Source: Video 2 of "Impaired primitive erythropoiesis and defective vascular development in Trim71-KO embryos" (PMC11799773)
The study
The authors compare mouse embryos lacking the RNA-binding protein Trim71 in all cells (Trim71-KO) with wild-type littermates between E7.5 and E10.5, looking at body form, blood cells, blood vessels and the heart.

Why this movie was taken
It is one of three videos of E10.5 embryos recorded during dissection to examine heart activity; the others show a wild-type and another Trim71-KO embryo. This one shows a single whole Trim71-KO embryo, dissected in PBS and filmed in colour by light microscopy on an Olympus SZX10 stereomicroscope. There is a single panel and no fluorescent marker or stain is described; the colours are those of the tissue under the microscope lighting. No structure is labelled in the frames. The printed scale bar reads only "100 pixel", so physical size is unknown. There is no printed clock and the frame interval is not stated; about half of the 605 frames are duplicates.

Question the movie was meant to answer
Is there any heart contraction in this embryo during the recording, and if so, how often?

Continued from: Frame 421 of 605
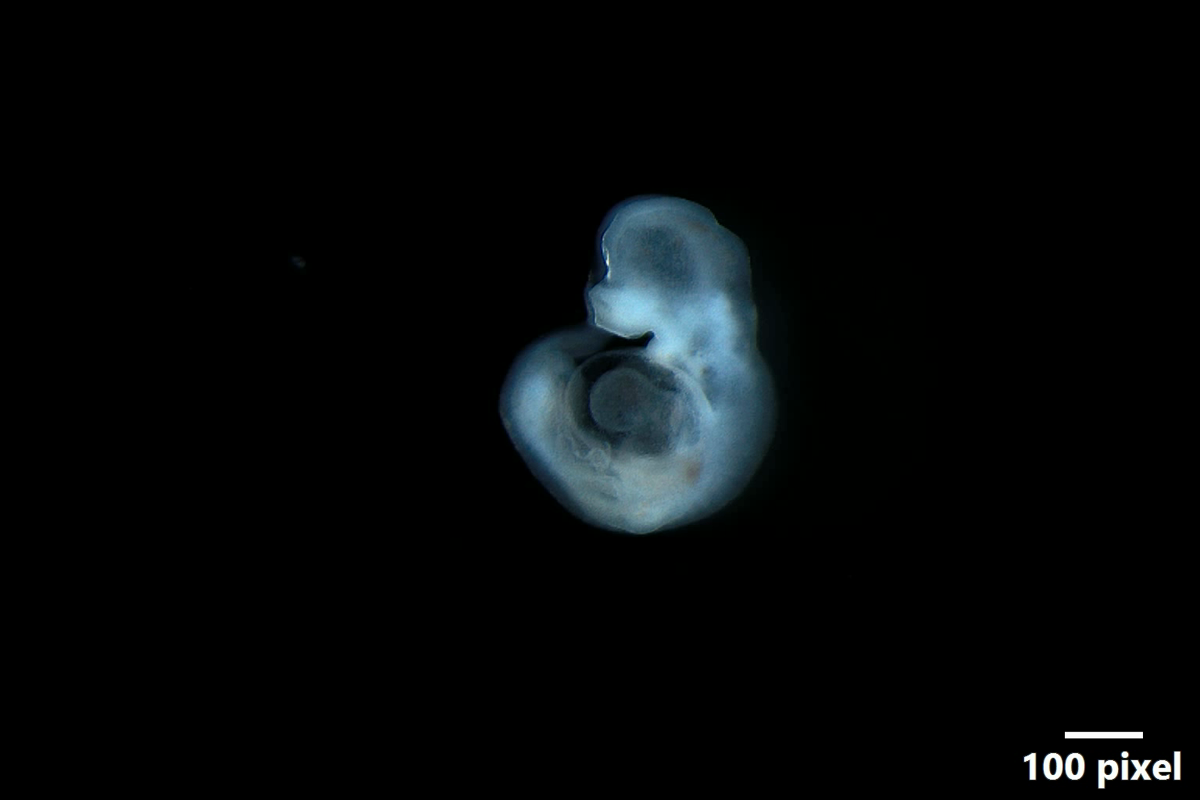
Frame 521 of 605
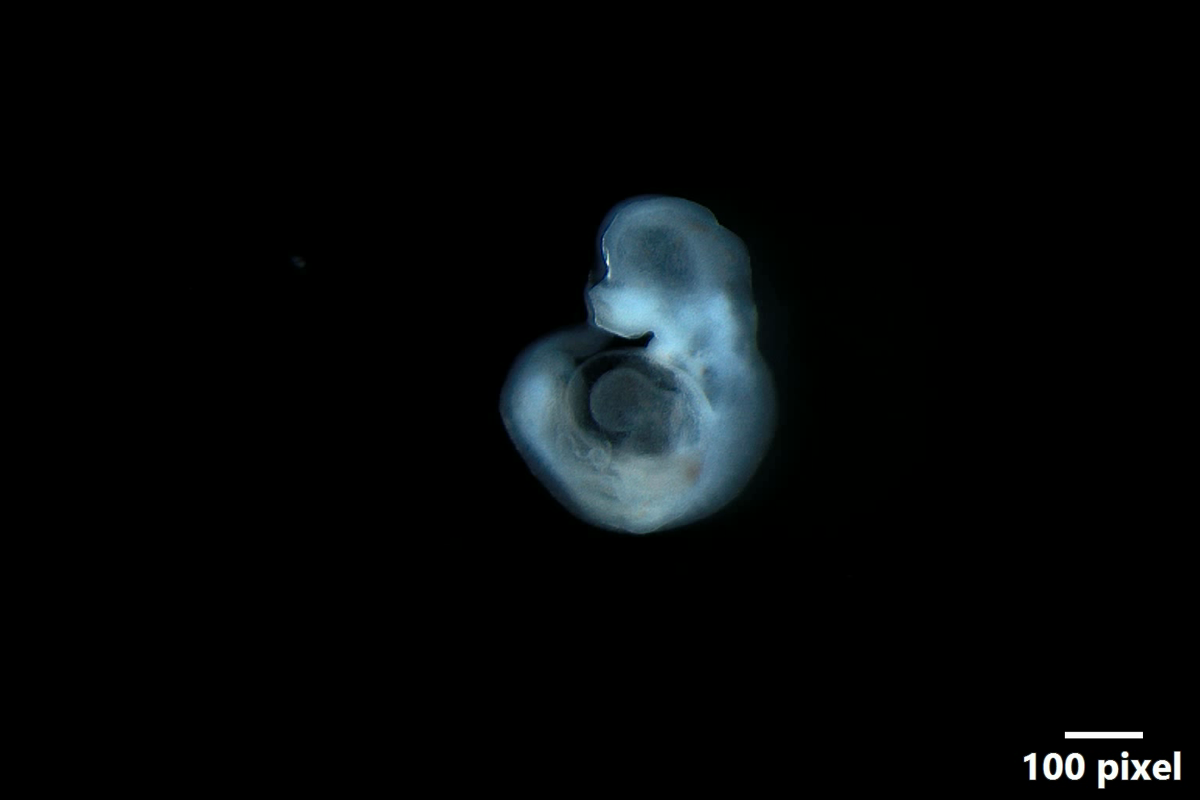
The heart is still silent late in the recording. Across the whole run from frame 421 to 521 the ventricle-like chamber makes no brief inward movement and the inflow side does not twitch separately; the only blip, near frame 465, is stronger in the head than in the heart and so is not a beat. The blood near the liver region stays in place, while the fold and caudal trunk creep on, the fold now close to a rounded loop.

The embryo's form cannot tell us whether this heart used to beat. In other work, mouse embryos lacking the sodium-calcium exchanger Ncx1 never start a heartbeat or circulation, yet can still be examined at E10.5, though they were already small at E9.5 (PMC8692754). Nor does the distended pericardium date the failure, since the other Trim71-KO embryo has a swollen sac around a heart that beats, atrium before ventricle. Fluid can therefore collect while the heart still contracts. Arrest throughout filming is now strongly favoured.

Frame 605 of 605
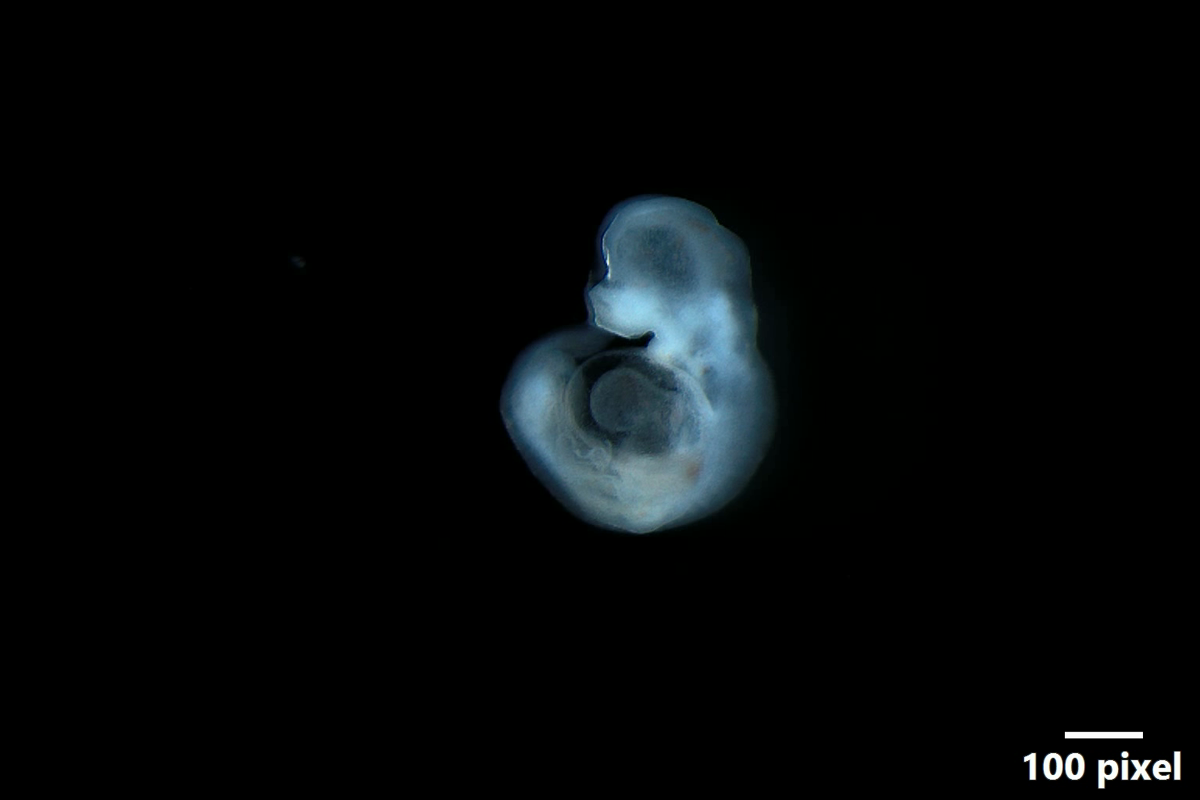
The heart ends the recording without having contracted. In the last stretch the ventricle-like chamber and the inflow side again show no brief shortening, and the blood near the liver region is where it was at the start. The slow creep of caudal trunk, membrane fold and ventricular free edge has nearly levelled off; over the whole film the trunk moved by little more than one per cent of the body's width, always in the same direction.

The count is zero beats over about 300 distinct exposures. The wild-type heart beat about every 44 exposures and the other Trim71-KO heart about every 100, so at similar filming rates roughly seven or three beats would have been expected. Without a frame interval this cannot become a maximum rate per minute. Trim71 loss could have impaired pacemaking, calcium handling or contraction, or the heart could have failed secondarily in a sick embryo. Placing it in warm, calcium-containing medium and pacing it electrically would help separate these causes.

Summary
At E10.5 a mouse heart is normally a looped tube dividing into chambers. Pacemaker cells at the inflow fire, gap junctions spread the excitation, and calcium-driven shortening of the myocardium pushes blood through embryo and yolk sac. In this Trim71-KO embryo the heart has formed at least one rounded chamber, probably the ventricle, within a wide, apparently fluid-filled pericardial space. From frame 1 to 605 it does not contract: no exposure shows the chamber or the inflow side shortening and relaxing, and the blood near the inflow and liver region stays in place. The only lasting change is slow and one-way. The curled caudal trunk creeps toward the heart by little more than one per cent of the body's width, the ventricle's free edge drifts the same way by about two per cent of the chamber's width, and a thin fold beside the pericardium opens from a tent into a loop. These changes run through the whole film, slowing toward the end, and look passive. Frame interval and temperature are unknown, so I cannot give times in seconds.

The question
There is no heart contraction in this recording; the count is zero beats in about 300 distinct exposures. A transient shortening of the ventricle of one to two per cent would have been noticed; on the less sharply outlined inflow side the limit is nearer a few per cent, so a very faint atrial twitch is less firmly excluded. The comparison embryos show that beats are readily detected in such films. The wild-type heart contracts four times in 198 exposures, about 44 apart. The other Trim71-KO heart contracts three times in 252, about 100 apart, atrium before ventricle. If the three were filmed at similar rates, this embryo should have shown about seven beats at the wild-type rhythm or three at the slower one. Arrest is therefore the best reading; beats rarer than one per recording remain possible, and the true frame interval would turn that into a maximum rate.

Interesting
First, this embryo and the slowly beating Trim71-KO embryo both have a distended pericardial sac, whereas the wild-type embryo shows no such swelling. Fluid can therefore accumulate while the heart still contracts, so distension may come before arrest rather than result from it. Confidence in the distension is fair, but two embryos cannot fix the order; imaging undisturbed embryos from E8.5, with ultrasound or in warm culture, would test it.

Second, haemoglobin colour is confined mainly to a small patch near the inflow and liver, while heart, head and trunk look pale; the wild-type heart is visibly filled with blood. This could mean pooling without flow, too few red cells, or bleeding at dissection. Confidence in the pallor is moderate; counting erythroblasts in yolk sac and embryo and staining vessels for PECAM1 would separate these.

Third, one Trim71-KO heart is silent and another beats slowly, so loss of Trim71 does not abolish the ability to beat. The silent heart may be a later stage of the same decline, a more severe developmental outcome, or a dying embryo; an earlier report found that mutants of this gene stop developing around E9.5 and die shortly thereafter (PMC4382986). Confidence is low with one embryo of each kind. Heart rates in many mutants at E9.5 and E10.5, with calcium imaging and pacing of silent hearts, would tell whether the pacemaker, the calcium release or the muscle fails.

